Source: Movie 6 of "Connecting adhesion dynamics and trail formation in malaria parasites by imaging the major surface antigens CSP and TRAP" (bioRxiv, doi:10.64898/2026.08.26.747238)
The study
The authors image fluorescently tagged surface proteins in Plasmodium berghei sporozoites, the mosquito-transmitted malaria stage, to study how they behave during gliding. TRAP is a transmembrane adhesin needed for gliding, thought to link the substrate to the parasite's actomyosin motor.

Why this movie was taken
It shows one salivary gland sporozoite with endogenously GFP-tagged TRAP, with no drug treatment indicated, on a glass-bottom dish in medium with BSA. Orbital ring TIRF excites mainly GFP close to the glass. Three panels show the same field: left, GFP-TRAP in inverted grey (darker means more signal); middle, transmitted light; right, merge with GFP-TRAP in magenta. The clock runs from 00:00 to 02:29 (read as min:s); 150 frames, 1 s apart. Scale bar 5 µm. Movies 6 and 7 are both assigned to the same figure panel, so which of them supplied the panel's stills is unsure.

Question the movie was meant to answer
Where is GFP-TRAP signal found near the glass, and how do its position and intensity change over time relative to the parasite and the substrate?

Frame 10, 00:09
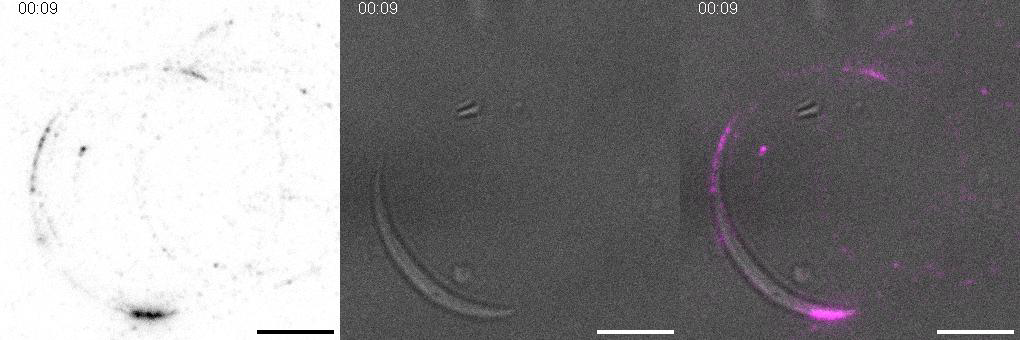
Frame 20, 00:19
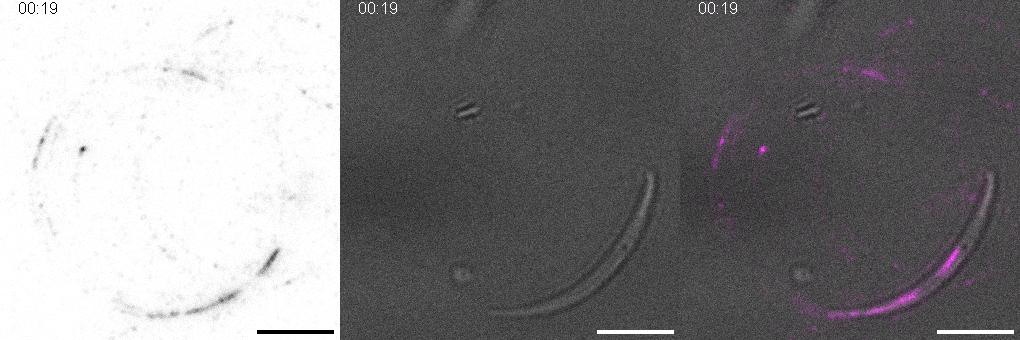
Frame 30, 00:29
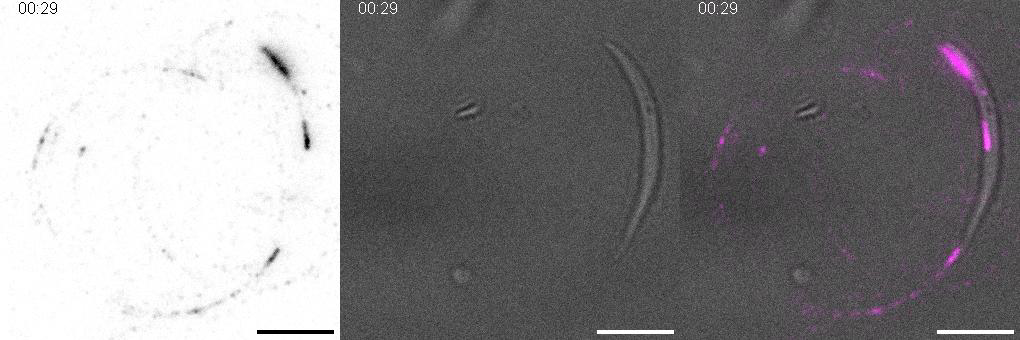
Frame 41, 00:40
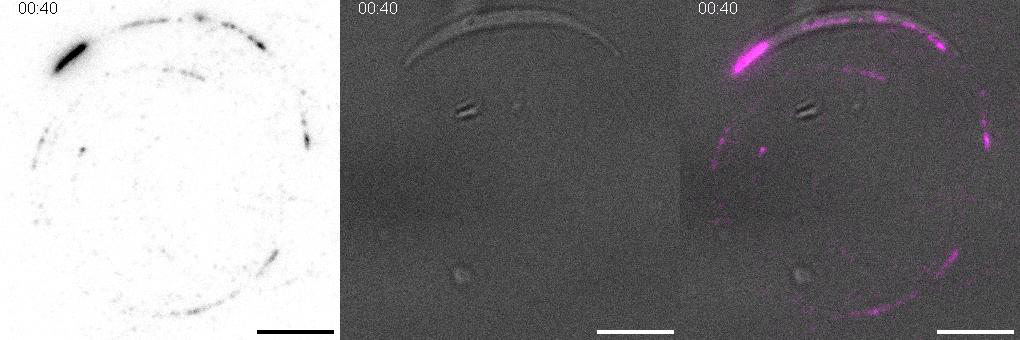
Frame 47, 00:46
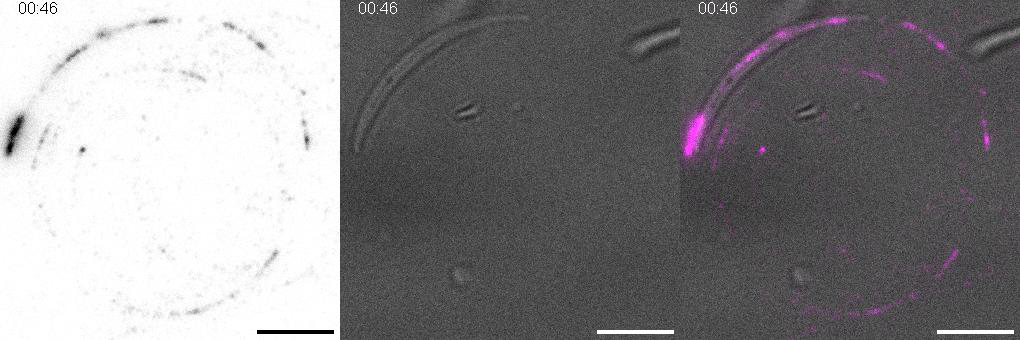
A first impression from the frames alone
Gliding slows while the tail is held at an old TRAP site and jumps when it lets go. Seen: from about 00:26 to 00:30 the tail is drawn into a straight taper ending at the fixed streak while the front crawls at about 0.3-0.7 µm/s despite a dense frontal TRAP patch. The tail frees at 00:31-00:33 and the cell moves at up to about 2 µm/s. Inference: rear detachment, rather than frontal TRAP supply, can limit speed. A later rear release near 02:01 brought no burst, so the relation is not universal.

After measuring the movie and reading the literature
Parasite slows at rear anchor, speeds after release
One gliding malaria parasite slowed by about half while its tail crossed an old patch of the adhesive protein TRAP and sped up as the tail left it; this is real in that event, but only a minority of such patches behaved this way, and the same paper already describes the effect.

A sporozoite glides by laying TRAP adhesion sites at its front, passing over them and leaving them behind. Can a site still gripping the tail brake the whole cell?

In the one event given, the described motion is real. The tip slows from 1.13 µm/s (frames 21-25) to 0.50 µm/s (28-31), then reaches 1.63 µm/s (33-35), with a peak of 1.88. During the slow phase the tail creeps at 0.39 µm/s across a fixed TRAP streak, narrow and straight. It leaves between frames 31 and 33, as the streak falls from 123 to 94. Drift and repeated frames are excluded. The tail creeps rather than being held fixed, slowing starts one to two seconds before its end reaches the streak, and stricter thresholds move the tail position. There is no recoil.

The cause is untested. Rear hold fits best, at about 60%, but a new frontal site builds up in frames 30-32 and frontal TRAP rises as the cell accelerates, so a frontal cause stays open. Neither force nor perturbation was measured here.

Nor is the relation general. Across two cells, 7 of 18 streak exits were followed by a gain above 0.5 µm/s, against a background of about 20% of windows, p about 0.06, and this includes two exits set by hand; 8 of 18 brought no gain. The automated test alone gave 5 of 17 and p of 0.57 and 0.23, yet it mis-timed the known event and so cannot show absence. The tail also left a brighter site without slowing. Movie 7, another sporozoite, holds two clear releases, at frames 22 and 42. The claim I keep is therefore narrow: some exits, not exits in general.

The source paper already makes the point with this very recording. Movie 14 is Movie 6 with boxes, and Fig. 6A plots site intensity with speed from 48 s, showing slowing before trail deposition and recovery after it. Fig. 4C shows the present interval without speed; Figs 5 and S6 give site intensities and a rear pull-out model. The nearest other paper opened, PMC12884444, links a fall in peak traction force to following speed peaks; PMC3406075 shows cleavage mutants sticking at the posterior end.

What is left as new is one more example and the count against generality. A body-length echo of streaks was looked for and is weak: the dwell-brightness link it needs is absent, and the paper's deposition intervals look exponential.

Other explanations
1) Frontal engagement drives the burst (about 30%). For: a new fixed site C builds up under the front in frames 30-32 (49, 160, 251), and mean frontal TRAP rises from 141-160 (frames 27-32) to 198 and 178 (frames 33-34), the seconds of the burst; slowing precedes tail contact. Against: frontal TRAP was equally high (167, 197) in frames 24-25 without such a burst; the patch is display-saturated in part, so its level is uncertain. Front and rear cannot be separated by timing in a body of near constant length.
2) Ordinary speed fluctuation (about 10%). For: the pooled count is not significant, and gains nearly as large occur at frames 71, 72 and 76. Against: the gain at frame 33 is the largest of 82.
3) Elastic recoil: no shortening on release; not supported.
4) Drift, repeated frames: excluded. The tail brightens in transmitted light in frames 28-32, perhaps because it lifts off; inference.

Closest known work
PMC12884444 (opened), nearest: traction force on P. berghei sporozoites is largest at the rear, and a fall of peak force is followed by speed peaks, read as rupture. Same: rear release followed by a speed peak. Differs: forces on gels, no TRAP imaged.
PMC3406075 (opened): TRAP cleavage-site mutants stick at the posterior end, disengage, move one body length and stick again. Differs: mutants, no live TRAP signal at the site.
Münter et al. 2009, Cell Host & Microbe (not opened; known through the two above and the source): rear bonds must rupture for forward movement.
Left as new beyond these and the source: only one further example at 1 s resolution, and the count that most streak exits show no clear gain.

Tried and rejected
Masks and circle fits lost the faint tail; replaced by path kymographs. First pooled test, on stitched paths, mis-timed site A (frame 28) and partly interpolated the tip at frames 36-40; Movie 6 p=0.63, Movie 7 p=0.053. Rerun within single paths with the lift-off stretch included: p=0.57 and 0.23, site A still mis-timed (29). With hand correction 7 of 18, p about 0.06. Trail brightness against tail dwell: Movie 7 r=0.56, shift p=0.007, but Movie 6 r=0.07, p=0.41. Body-length echo: weak. Recoil: none. TLCK Movie 15 not remeasured; Fig. 6B plots it.

